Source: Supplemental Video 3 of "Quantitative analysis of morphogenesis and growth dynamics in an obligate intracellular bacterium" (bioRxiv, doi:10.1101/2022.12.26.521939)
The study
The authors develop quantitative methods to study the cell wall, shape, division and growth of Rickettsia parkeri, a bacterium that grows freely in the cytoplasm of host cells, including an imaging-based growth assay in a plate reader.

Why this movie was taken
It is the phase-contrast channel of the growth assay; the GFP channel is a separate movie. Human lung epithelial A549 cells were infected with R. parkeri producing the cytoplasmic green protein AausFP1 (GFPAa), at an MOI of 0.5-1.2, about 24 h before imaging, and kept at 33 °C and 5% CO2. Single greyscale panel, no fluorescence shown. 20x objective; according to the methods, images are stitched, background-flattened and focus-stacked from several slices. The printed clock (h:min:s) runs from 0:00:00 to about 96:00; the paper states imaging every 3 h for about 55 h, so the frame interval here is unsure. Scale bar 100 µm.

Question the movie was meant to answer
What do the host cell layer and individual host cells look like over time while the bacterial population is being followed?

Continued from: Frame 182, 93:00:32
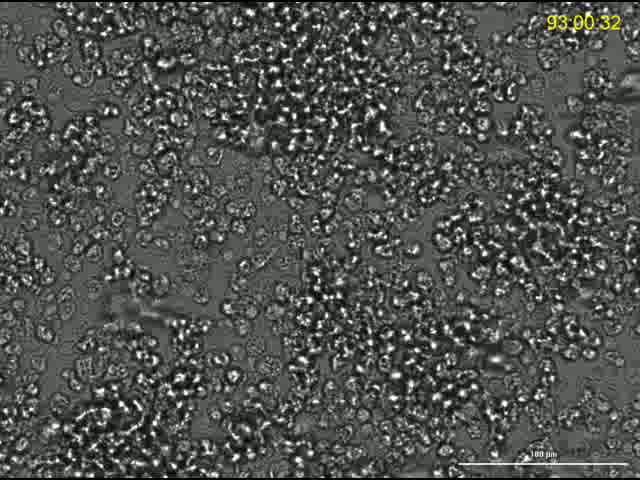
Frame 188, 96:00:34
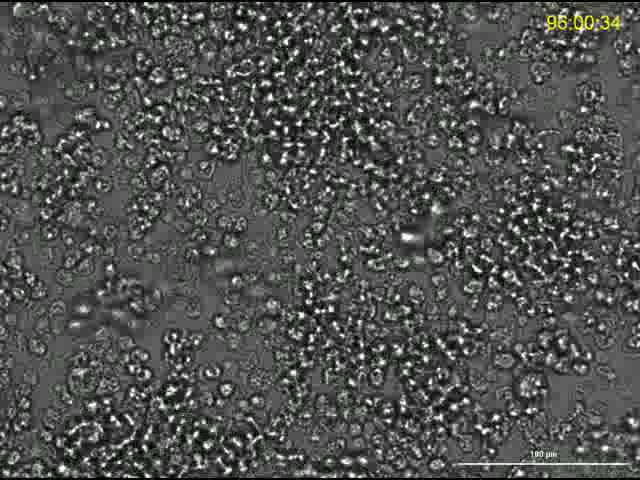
The dead or dying host population ends the movie as a weakly held bed of corpses, about 120 hours after infection if the clock is right. After a small shared shift of the view, the right-hand mound, the small clumps in the left-hand gap and the oval body by the lower heap keep their relative positions.

Loose aggregates still move. A blurred, bright clump now covers the seam between the central heap and the right-hand mound, while crisp bodies beside it stay put, so it is probably suspended material. The streak beside the oval body clears, and blur spreads above the lower-left heap. A granular body about 17 µm across appears at the lower right, probably drifted in; it could be a small clump. The pale ring below the central heap is no longer distinct, so it gives no sign of a surviving host.

No cells respread. Loss of cohesion at 48 to 60 hours was the decisive change, but without uninfected cells its cause, including *Rickettsia*, remains unproven.

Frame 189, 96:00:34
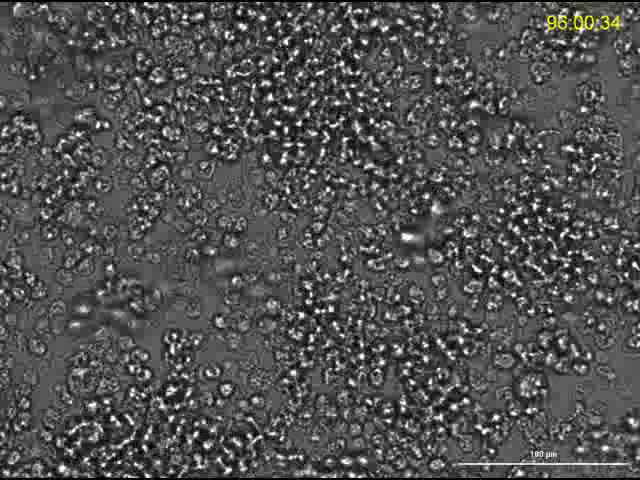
The dead or dying host population shows no new behaviour here: the clock still reads 96:00:34, and the heaps, the loose bodies between them and even the blurred clump at the seam between the central heap and the right-hand mound are unchanged. Suspended material would be expected to move between separate exposures, so this is almost certainly the final image repeated. The stillness therefore does not show that the cells have settled, stuck down or stopped drifting.

My phrase "bed of corpses" was firmer than this channel allows. Lasting rounding, loss of cohesion and no visible respreading make widespread host death likely, but phase contrast does not test membrane integrity or metabolism, so some bodies could still be alive. Whether *Rickettsia* persists inside them also remains unseen.

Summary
A549 epithelial cells supply the cytoplasm in which *Rickettsia parkeri* grows and, from other work, the neighbours that engulf bacteria-filled protrusions during spread (PMC11796396). At 0 h, about a day after infection, the cells formed attached cords and islands with intact outlines. From 12 to 36 h they drew into thicker clusters while marginal cells rounded and some broke up. The neck to the right-hand mound thinned by 30 h and was severed by 33 h, probably because contraction exceeded adhesion. From about 42 h, clustered cells became refractile and rounded. Between 51 and 60 h the islands came apart into loose bodies, many about 10 µm across. The heaps where the central cord and right-hand mound had stood began to settle by 60 h and the gaps by 66 h; from then to 96 h the layer mostly held its pattern while suspended aggregates passed over it. No cell visibly respread. Widespread death is likely but not directly measured. Bacterial load is invisible here, but the companion GFP movie shows GFPAa rising over the same cells before they failed. No uninfected control is shown, so the cause is not proven.

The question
The movie answers this clearly for the layer and partly for individual cells. The 0 h frame shows attached, mostly outlined cells in a patchy network. The 33 to 36 h frames show its first break, and 48 to 51 h show refractile, rounded heaps with some flatter clusters remaining. The 54 to 60 h frames show loss of cohesion, while 66, 81 and 96 h show a settled, unrecovered layer. Early on, some cells can be followed through rounding and breakup. From 51 to 57 h, movement and three-hour gaps prevent tracking; after about 66 h, many bodies can be followed again, but only as remains. The movie cannot show when each cell died, whether its membrane leaked, or whether infection was responsible.

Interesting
1. Retraction preceded collapse: the network thickened and a bridge broke by 33 h, well before general scattering and while GFPAa in the companion movie was still low in most of the field. Infection may weaken adhesion or raise tension, but crowding could too. Infected layers differ: the companion GFPuv infection also collapsed at about 48 to 54 h, while the more confluent layer with BFP bacteria was still mostly attached at 54 h. The sequence is fairly certain, the cause is not. Uninfected controls matched for density, traction-force measurements and myosin inhibition would test it.

2. Clusters failed in the order of their bacterial load. At 42 h GFPAa was strongest in the right-hand and lower-left mounds, which turned refractile first; the central cord had about half as much and followed by 48 h. The isolated left-hand cluster was near gap level, stayed low in contrast at 51 h and frayed by 54 h, after its own signal had risen. Poor bacterial access to an island without contacts is a likely reason for its delay. I am confident of the order, less so of the cause, since thick clusters give more signal and several clusters share one well. Per-cell bacterial counts with death dyes would test it.

3. Bacterial signal stopped rising when the host layer failed. In this field GFPAa doubled about every 5 to 6 h from 27 to 51 h, peaked near 57 h, as the islands scattered, and fell by roughly a quarter by 90 h. Loss of intact hosts could end growth, but display saturation, leakage and loss of floating cells also affect the signal. Whole-cell-sized bodies still drifted late, with a blurred raft at 81 h cleared by 84 h, so local changes need not mean growth. Plaque assays of floating and attached fractions, with a membrane-permeability dye, would test it.

